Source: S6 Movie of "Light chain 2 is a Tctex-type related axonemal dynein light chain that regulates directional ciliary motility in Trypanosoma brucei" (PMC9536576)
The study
The authors use RNAi to lower TbLC2, a putative light chain of the dynein motors that bend the cilium, in procyclic-form T. brucei, and test what it does in ciliary beating and swimming. Many experiments are done in cells also depleted of FLAM3, a flagellar attachment zone protein; this leaves the single cilium mostly detached from the cell body, held only at its proximal end, so its shape can be followed.

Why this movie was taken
It is a high-speed recording of FLAM3-LC2 double-knockdown cells (doxycycline-induced RNAi). One panel, no fluorescent marker. The methods for high-speed imaging describe bright field, a 60x objective, slight defocus and a chamber about 5.7 µm deep. Recorded at 200 frames per second, 250 µs exposure; printed clock 0.000 to 2.990 s. The file has 600 frames but only about 300 distinct ones. The scale bar is probably 10 µm (given in the next movie's caption for "both movies"). No control cell is shown.

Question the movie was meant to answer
How does the cilium beat in these cells, in bend shape and direction of travel, and what does the cell body do meanwhile?

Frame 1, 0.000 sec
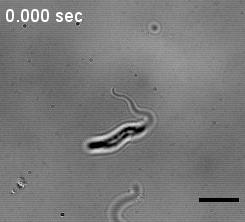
This cell is a procyclic *Trypanosoma brucei*: a stiff, elongated body with a single cilium, whose 9+2 axoneme is accompanied by a paraflagellar rod. ATP-driven dyneins slide the doublet microtubules, and regulating where and when they act turns sliding into travelling bends. In unmodified cells, tip-to-base waves usually drive swimming with the ciliary tip leading, while base-to-tip waves of more asymmetric bends reverse or reorient the cell. The flagellar attachment zone normally ties the cilium along the body, so the two deform together. FLAM3 depletion loosens that tie; LC2 depletion then tests what this putative dynein light chain contributes to starting, shaping and directing bends. Without a control here, the movie alone cannot assign a defect to LC2.

Now the axoneme is bent at several points at once. The cilium leaves one end of the body, makes a strong turn near its base, folds back beside the body, and carries shallower alternating bends out to a hooked tip. The free part, about 15 µm if the bar is 10 µm, is clear of the body, as expected after FLAM3 loss. The body is gently S-shaped, which may be its resting form. One frame cannot show whether these bends travel, or which way; a second, out-of-focus cell lies nearby.

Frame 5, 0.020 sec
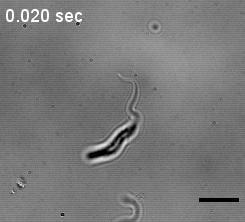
The axoneme is actively reshaping its bends, and the body swings in response. Over 20 ms the reverse bend just beyond the basal turn shifts a few micrometres toward the base, while the basal turn shortens and opens. That suggests tip-to-base travel in the proximal cilium. The next bend out grows sharper but stays about the same distance from the tip, so a clean wave along the whole length is not yet shown; unbending at the base could explain part of this.

As the basal turn opens, the cilium swings away from the body and the body rotates roughly 15° the opposite way, as expected at this scale, where viscosity dominates and the swimmer's torques must balance. The body's ciliated end turns further than its rear, so the S shape is partly dynamic rather than simply its resting form; the cilium's proximal attachment probably transmits this bending. The tip fades, probably moving out of focus. The neighbouring cell also bends.

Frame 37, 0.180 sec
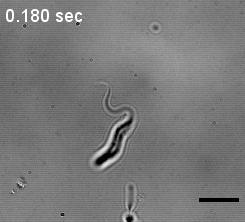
The axoneme is now clearly sending bends from tip to base, which settles the doubt left earlier. The bend near the tip at 0.020 sec becomes a hook and the cilium behind it straightens. From about 0.040 sec the hook runs down to within 3-4 µm of the body by 0.085 sec (if the bar is 10 µm), then lingers at the base until about 0.130 sec. A second bend of the same sense descends between about 0.130 and 0.165 sec, so both travel at roughly 160-200 µm/s and pass the same point 75-80 ms apart. Dyneins must therefore still be switching in sequence along the doublets from the distal end; in these knockdown cells, any remaining LC2 could contribute.

The body's ciliated end straightens between bends and curves again as each nears the base, supporting mechanical transmission through the remaining attachment. The S shape persists, so it probably also has a resting component. The body turns about 20° but its centre moves less than 1 µm: these two beats reorient the cell more than they propel it. Without a control, that cannot be blamed on LC2 loss, because detaching the cilium may itself weaken propulsion.

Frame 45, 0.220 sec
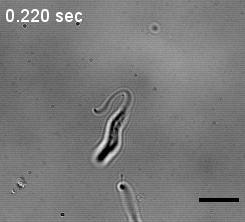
The axoneme starts and propagates another tip-to-base bend, so distal initiation is repeating, and at a steady pace. The small bend near the tip grows into a deep hook and travels about 7 µm toward the base in 40 ms (if the bar is 10 µm), close to the previous bend's speed. Ahead of it, the opposite bend runs into the base by about 0.200 sec; behind it, a new opposite bend forms at the tip. Dynein activity is therefore probably still switching between opposing sides of the axoneme in these knockdown cells.

The body answers each phase. As the basal turn opens, the body slips backward and counter-rotates about 15°, its ciliated end straightening; as the hook travels down, the body moves forward and rotates partly back. Its net advance, roughly 1 µm with the ciliated end leading, shows some propulsion beyond the mainly reorienting beats before. Drag on the travelling hook probably drives it, though flow from the nearby moving neighbour could contribute.

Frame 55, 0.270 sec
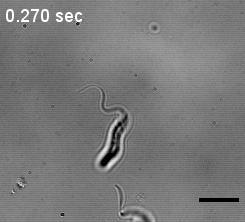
The axoneme completes another switch between opposite bends, but pauses on the way. The small opposite bend at the tip deepens and runs down the cilium to about 5 µm from the body by 0.240 sec (if the bar is 10 µm), while the earlier hook is compressed into the base. By about 0.245 sec a bend of the hook's sense appears at the tip, roughly 65 ms after the hook began. Both bends then barely move until about 0.270 sec. Bends are thus still started about 15 times per second, but their travel briefly stalls, so the rhythm is less steady than it seemed. The alternation strengthens the inference that dynein activity switches between opposing sides of the axoneme from the distal end.

As the cilium unfolds from beside the body and reaches ahead, the body slips back about 1.3 µm, mostly between 0.235 and 0.270 sec, with little rotation. This recoil cancels the last advance, so that gain was mostly oscillation. Drag on the unfolding cilium probably pushes the body back, though the neighbour retreats too and its flow may contribute.

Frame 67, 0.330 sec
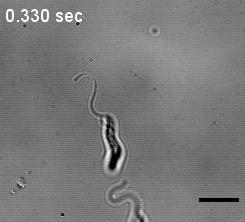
The axoneme releases the paused bends and repeats its cycle. The arch near the tip travels to the base by about 0.310 sec, followed by an opposite bend that forms at the tip by 0.290 sec and reaches the base in about 40 ms. By about 0.320 sec the cilium regains the shape it held at 0.270 sec. The next arch follows, passing the same point on the cilium about 65 ms after the last, near 15 beats per second. Distal initiation and alternating dynein activity therefore persist in this knockdown cell.

The body advances about 1 µm while the two bends move down the cilium, then turns about 25° and slips back after 0.310 sec, as the cilium unfolds from its side to point ahead. Drag on the unfolding cilium probably supplies this counter-torque, so the beat again reorients more than it propels.

The neighbour's cilium also forms a hook at its tip that deepens and moves toward its base, so tip-to-base beating is not peculiar to one cell. Its nearness could add to the body's turn.

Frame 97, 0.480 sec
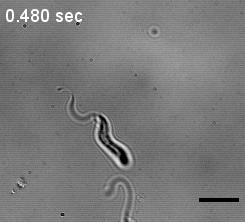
The axoneme keeps launching alternating bends from tip to base, but more slowly: about two cycles in 150 ms, near 13 beats per second against roughly 15 before. The arch near the tip at 0.330 sec tightens at the base by 0.380 sec with an opposite bend behind it, and a fresh arch marks the tip at about 0.400 sec. Bends then barely advance until 0.430 sec before moving on, much like the shorter hold at 0.245-0.270 sec, so such hesitations recur. Dynein switching probably paused briefly; drag or residual LC2 could matter, but cause cannot be assigned here.

The body's centre ends only about 1 µm or less from where it began (if the bar is 10 µm). Most of its 25° net turn comes after 0.455 sec, as an arch enters the base; the same phase one beat earlier turned it far less. The neighbour's cilium then sweeps close to the body's rear, so its flow may have added torque. The distal cilium drops out of focus, suggesting the beat is not strictly planar.

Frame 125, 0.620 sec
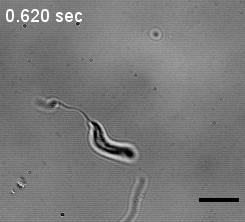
The axoneme completes one more tip-to-base bend, then its beat falters. The tip arch travels down the cilium within about 45 ms and tightens beside the body by 0.525 sec, with the opposite bend behind it. After 0.550 sec those two bends no longer run into the base: they flatten and shift slightly outward, while a new arch stays near the tip until 0.620 sec. Dynein-driven bending has probably relaxed proximally without the distal bend being passed on; elastic unbending explains the outward shift as well as a true base-to-tip wave would. The neighbour forms a new hook meanwhile, so the stall seems specific to this axoneme. The tip's blurred loop supports a non-planar beat.

The body swings about 25° and advances roughly 1.5 µm (if the bar is 10 µm) as the arch descends, then slips back as the cilium unfolds ahead. Its net result is a turn of about 20° with almost no progress; without a control, LC2 loss cannot be blamed.

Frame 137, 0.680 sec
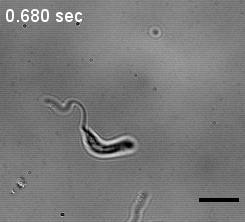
The axoneme releases its stalled distal bend, but that bend does not reach the base. The arch travels about 5 µm tip-to-base (if the bar is 10 µm) by 0.640 sec, although the cilium's changing tilt through focus makes that distance approximate. It then hovers about 5 µm from the body until 0.660 sec, and by 0.680 sec lies about 7 µm away, while the opposite bend beyond it has also shifted tipward. A kink at the cilium's exit suggests a new basal bend. Dynein activity may therefore be switching briefly to base-to-tip propagation. Passive straightening of the proximal cilium remains possible, because no bend has yet travelled from base to tip.

The body turns about 20° as its ciliated end swings aside and its rear swings the other way, while its centre shifts only about 1 µm. Its S shape gives way to a deeper single curve, so the S is less fixed than I suggested; ciliary force on the flexible body or a partial roll could explain this.

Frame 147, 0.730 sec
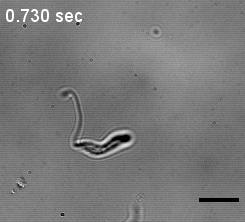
The axoneme is now carrying its bends outward, from base to tip, which supports the switch in direction I raised as a possibility. The arch that had hovered midway along the cilium moves about 5 µm toward the tip in 50 ms (if the bar is 10 µm), roughly half the speed of the earlier tip-to-base bends. The opposite bend beyond it shrinks and is gone by about 0.720 sec, though the tip's blur makes its exit uncertain. Meanwhile the kink at the cilium's exit sharpens to roughly a right angle, in the opposite sense to the arch. Passive straightening alone now seems less likely; dyneins are probably switching from the base. The arch began distally, however, so no base-formed bend has yet travelled the whole length.

As this basal bend grows, the body counter-rotates about 25° and its ciliated end flexes back, restoring a shallow S. The body's centre moves only about 1 µm, toward the ciliated end, so the reversed beat reorients the cell without yet driving it backward.

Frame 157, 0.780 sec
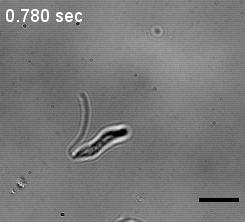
The axoneme finishes clearing its distal bend outward, which strengthens the case for base-to-tip propagation, while its basal bend keeps growing. The arch near the tip shortens to a small hook by 0.745 sec and is nearly gone by 0.755 sec, as the stretch behind it straightens. The bend at the cilium's exit then closes from roughly a right angle to a narrow fold, probably through sustained dynein activity near the base. That fold has barely left the body, so no base-formed bend has yet travelled. A gentle opposite curve appears beyond it: it could be a new active bend, or drag holding back the distal cilium as the base swings.

The cilium swings toward the body, which counter-rotates about 15° as its ciliated end flexes away and its curvature flattens. Its centre moves less than 1 µm (if the bar is 10 µm), so this stroke mainly reorients the cell. The neighbour is now too far off to be the likely cause.

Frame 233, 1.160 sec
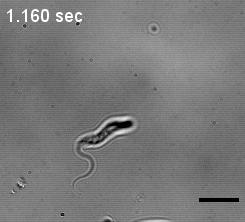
The axoneme now sends a base-formed bend outward, the missing evidence for base-to-tip propagation, and then turns back to tip-to-base beating. The narrow fold at the cilium's exit becomes a tight loop about 3 µm from the body at 0.845 sec and about 9 µm away by 0.930 sec (if the bar is 10 µm), opening at the tip by 0.950 sec; the distal cilium slides past the body and shortens beyond it. Dyneins are therefore probably switching sequentially from the base, though more slowly than in the earlier tip-to-base beats.

The opposite bend behind the loop hovers, spreads outward to 8-9 µm by about 1.030 sec, then reverses and runs into the base by 1.060 sec. Two further bends form near the tip and descend in turn, so distal initiation is restored.

The body's ciliated end flexes sharply as the loop leaves, the body turns back about 30°, and its centre slips about 3 µm rear-first by 0.970 sec, as a reversed wave could drive, though unfolding drag or the returning neighbour's flow could contribute. It regains about 1 µm by 1.160 sec, consistent with restored forward beating.

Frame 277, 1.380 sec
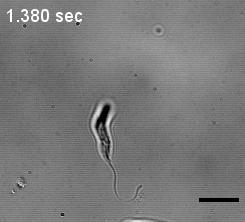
The axoneme has settled into regular tip-to-base beating. A hook near the tip, with the cilium unfolded ahead of the body, recurs at about 1.235, 1.305 and 1.380 sec. Each hook then runs down the cilium into the base, and the opposite bend behind it travels about 11 µm inward in about 50 ms (if the bar is 10 µm), more than twice as fast as the outgoing loop did. The period is 70-75 ms, near 14 beats per second. Dynein switching has returned to distal initiation and alternates between bend directions.

The body turns about 65° with only about 1 µm net displacement. It rotates 15-25° each time the cilium unfolds, probably by counter-torque, and barely turns back as it refolds, so the asymmetric beat ratchets the cell round. It advances 1-2 µm on each fold and slips back on each unfolding. Rotation continues after the neighbour withdraws, making its flow an unlikely main cause.

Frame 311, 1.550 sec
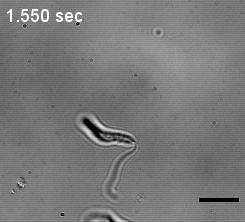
The axoneme switches its beat direction again, so the regular tip-to-base rhythm was short-lived. Until 1.435 sec the tip hook travels down the cilium, from about 10 to 3 µm from the body (if the bar is 10 µm). Instead of entering the base, it then moves back outward, reaching the tip region by 1.550 sec and driving the opposite bend off ahead of it. Its outward speed, roughly 90 µm/s, is about half its initial inward speed, as in the earlier reversal. A new opposite bend sharpens at the cilium's exit behind it, so dyneins are probably being activated from the base again. What triggers the switch is not visible, and LC2's part cannot be judged without a control.

The body's ciliated end flexes away as this basal bend grows, and the body turns about 50° after 1.435 sec while its centre shifts only 1-2 µm. Counter-torque from the cilium swinging the other way probably explains this: the reversal reorients the cell rather than backing it up.

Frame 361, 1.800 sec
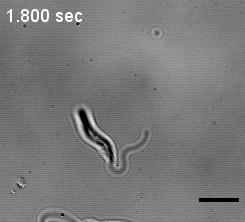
The axoneme sends a base-formed bend along almost its whole length, the second such wave and the clearest case of base-to-tip beating here. The bend at the cilium's exit closes into a narrow fold by 1.590 sec, becomes a loop 4-5 µm from the body at 1.635 sec and about 6 µm away at 1.675 sec (if the bar is 10 µm), then reaches the tip region as a hook by 1.715 sec. An opposite bend follows it out to about 4-6 µm, suggesting alternating dynein switching. From about 1.745 sec that bend turns round and tightens against the body, and by 1.800 sec the bend left near the tip has also moved inward: tip-to-base beating has resumed, the following bend turning back just as it did after the first reversal.

The body's ciliated end flexes as the loop leaves, and the body turns back about 30° and backs up roughly 3.5 µm between 1.590 and 1.715 sec. My last note was premature: this reversal does drive the cell rear-first, though drag on the unfolding cilium may contribute.

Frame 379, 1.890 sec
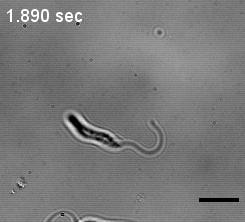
The axoneme continues the restored tip-to-base beating. A bend that appears near the tip by 1.815 sec deepens into a hook and travels down the cilium, from about 10 to 2 µm from the body in 45 ms (if the bar is 10 µm), while an opposite bend forms behind it. By 1.860 sec the cilium has regained its 1.800 sec shape, so one cycle takes about 60 ms, near 17 beats per second, slightly quicker than the early rhythm. The inward speed, about 180 µm/s, is roughly twice that of the last reversal. Dynein switching from the distal end has probably recovered fully, so these knockdown cells retain both directions of beating.

The body slips back about 1.5 µm as the cilium unfolds, advances about as far as the hook descends, then slips back again, gaining almost nothing. It turns only slightly on the first unfolding but over 20° on the second, so counter-torque varies between similar beats; a roll or a non-planar stroke may explain this.

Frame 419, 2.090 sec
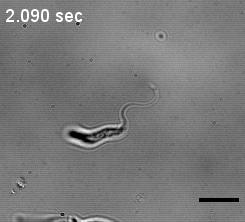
The axoneme keeps up regular tip-to-base beating for three cycles. A hook near the tip, with the cilium unfolded ahead of the body, recurs at 1.890, 1.955, 2.025 and 2.090 sec. Between these, each hook runs down the cilium and folds against the base while an opposite bend forms behind it and follows it in. The period is 65-70 ms, about 15 beats per second, so distal dynein initiation is steady again. The bends still move inward up to 2.090 sec, where the cilium leaves the body almost at a right angle as the basal turn opens.

The body advances about 1.5-2 µm on each fold and slips back a little over 1 µm on each unfolding, gaining about 1.3 µm over the three cycles (if the bar is 10 µm). It turns 15-18° on each unfolding and only about 5° back on each fold, roughly 35° in all, so the asymmetric beat again ratchets the cell round more than it propels it.

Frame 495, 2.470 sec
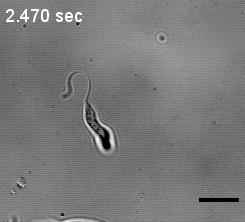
The axoneme continues steady tip-to-base beating for about five more cycles, without the holds seen early on. In each, an arch forms at the tip, deepens as it runs down the unfolded cilium, and tightens into the base in 30-40 ms, with an opposite bend following it. The cilium unfolds at roughly 2.100, 2.170, 2.245, 2.315, 2.385 and 2.455 sec, a period near 70 ms or 14 beats per second. Distal dynein initiation has therefore held its rhythm since about 1.8 sec.

The body turns about 110° while its centre moves only about 2 µm (if the bar is 10 µm). It swings forward 1-2 µm on each fold and back as far on each unfolding. Each unfolding turns it toward the side where the cilium folds, by 15-30° at first and 30-40° after 2.290 sec, and each fold turns it back only 3-11°. The asymmetric beat thus ratchets the cell round; a changing roll or out-of-plane bending could explain the larger turns.

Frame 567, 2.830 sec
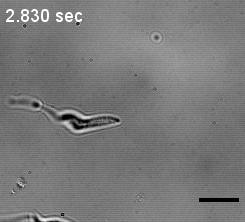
The axoneme keeps beating tip to base until about 2.750 sec, then stalls and probably begins a third reversal. Four more arches run from the tip into the base, three of them in 30-40 ms each and the last in about 60 ms. As the cilium unfolds again at 2.765 sec it stays nearly straight for about 50 ms, with a small bend held at the tip, so distal initiation has probably paused. From 2.820 sec a dark spot appears about 6 µm from the body (if the bar is 10 µm), probably a bend whose segment runs toward or away from the viewer. The increasing blur of the distal cilium also suggests bending out of plane.

The body advances about 3 µm by 2.650 sec while turning only about 25°, its best forward run so far. It then turns about 30° more within 60 ms and slips back about 1 µm as the cilium unfolds at 2.750-2.770 sec. Its rear sharpens while its ciliated end darkens, so the cell probably also rolls or tilts, which may change how ciliary bends turn into rotation.

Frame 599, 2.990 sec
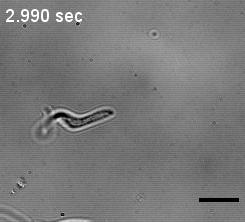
The axoneme beats from base to tip as the movie ends, confirming the third reversal. The out-of-plane bend, marked by the dark spot, moves from about 6 to 10 µm from the body by 2.890 sec (if the bar is 10 µm) while the cilium beyond it shortens to nothing, so it leaves at the tip. Behind it, the bend at the cilium's exit tightens, then moves outward as a blurred loop, about 5 µm from the body by 2.990 sec, while the cilium beyond it shortens. Dyneins are probably being activated from the base again. The loop's blur supports non-planar bending.

The body turns about 20-25° and its ciliated end flexes sharply, then partly rotates back and relaxes into a shallow S as the loop leaves; its centre moves only 1-1.5 µm. This knockdown cell thus beats both ways but mostly reorients. Without a control, neither the switching nor the poor progress can be assigned to LC2 loss.

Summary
The cilium's dyneins slide axonemal microtubules, and sequential switching turns that sliding into travelling bends. After FLAM3 depletion the cilium is mostly free, so it drives the body mainly through its proximal attachment. From 0 to 0.525 sec, alternating bends run tip-to-base, passing a given point every 65-90 ms (about 11-16 per second), with holds near 0.245-0.270 and 0.395-0.430 sec. The rhythm then stalls, and from about 0.660 to 1.030 sec bends move base-to-tip more slowly. Tip-to-base beating returns at about 1.030 sec. A second reversal runs from 1.435 to about 1.74 sec. Tip-to-base beating then holds for about a second, to 2.750 sec, mostly at 14-17 beats per second. After a stall of about 50 ms with the cilium nearly straight, a third reversal runs from about 2.820 sec to the end. Throughout, the body flexes, advances and slips back. It turns through nearly one and a half net rotations in one sense but ends only about 9 µm from its start (if the bar is 10 µm). The system reorients far more than it progresses.

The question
The movie answers the description well. The main cell beats in both directions. Its tip-to-base beat carries alternating hooks and arches down the cilium (for example 0.180-0.330, 1.235-1.435 and 1.800-2.750 sec). Its base-to-tip beat forms a tight fold at the cilium's exit that leaves as a loop (0.780-0.950, 1.590-1.715 and about 2.9-2.990 sec); a second double-knockdown cell, in S8 Movie, shows the same fold and loop. Meanwhile the body counter-rotates, bends at its ciliated end and oscillates by 1-2 µm, slipping back about 3-3.5 µm in each of the first two reversals. Direction is unclear only while the cilium is stalled. The movie cannot show what LC2 loss changes: there is no control, and knockdown in this cell is not measured.

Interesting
1. A bend can turn round partway. Inward bends halt (near 0.660 and 1.435 sec) and move outward at about half their inward speed; the bend following each loop does the opposite, starting outward and then running inward (near 1.030 and 1.745 sec). Distal and basal initiation may compete for one axoneme. Related parasites carry different dynein-docking complexes in proximal and distal axoneme, and losing the distal one reduces tip-to-base beating and increases base-to-tip beating (PMC11971395). The turnaround is clear, the mechanism a guess. In both early reversals the exit bend becomes visible some 20-40 ms after the halt rather than before it, though the attached proximal cilium is hidden. Tracking curvature in many FLAM3-only and double-knockdown cells would test this order.

2. The body turns in the same net sense during tip-to-base beating and while each reversal's basal fold builds (about 50° in each of the first two), then turns back about 30° as the loop leaves. The fold had the same sense in both. In Leishmania the base-to-tip beat has a fixed polarisation (PMC7595685), so a built-in bias of the axoneme could explain this; a bent body or a chamber surface could too. Measuring mean ciliary curvature and turning sense in many cells, in shallow and deep chambers, would help separate these.

3. The cilium probably bends out of plane, especially around the third reversal (dark spot at 2.820-2.890 sec, blurred loop at 2.990 sec). The body's changing outline suggests it also rolls or tilts. Fast three-dimensional or holographic imaging could separate these.

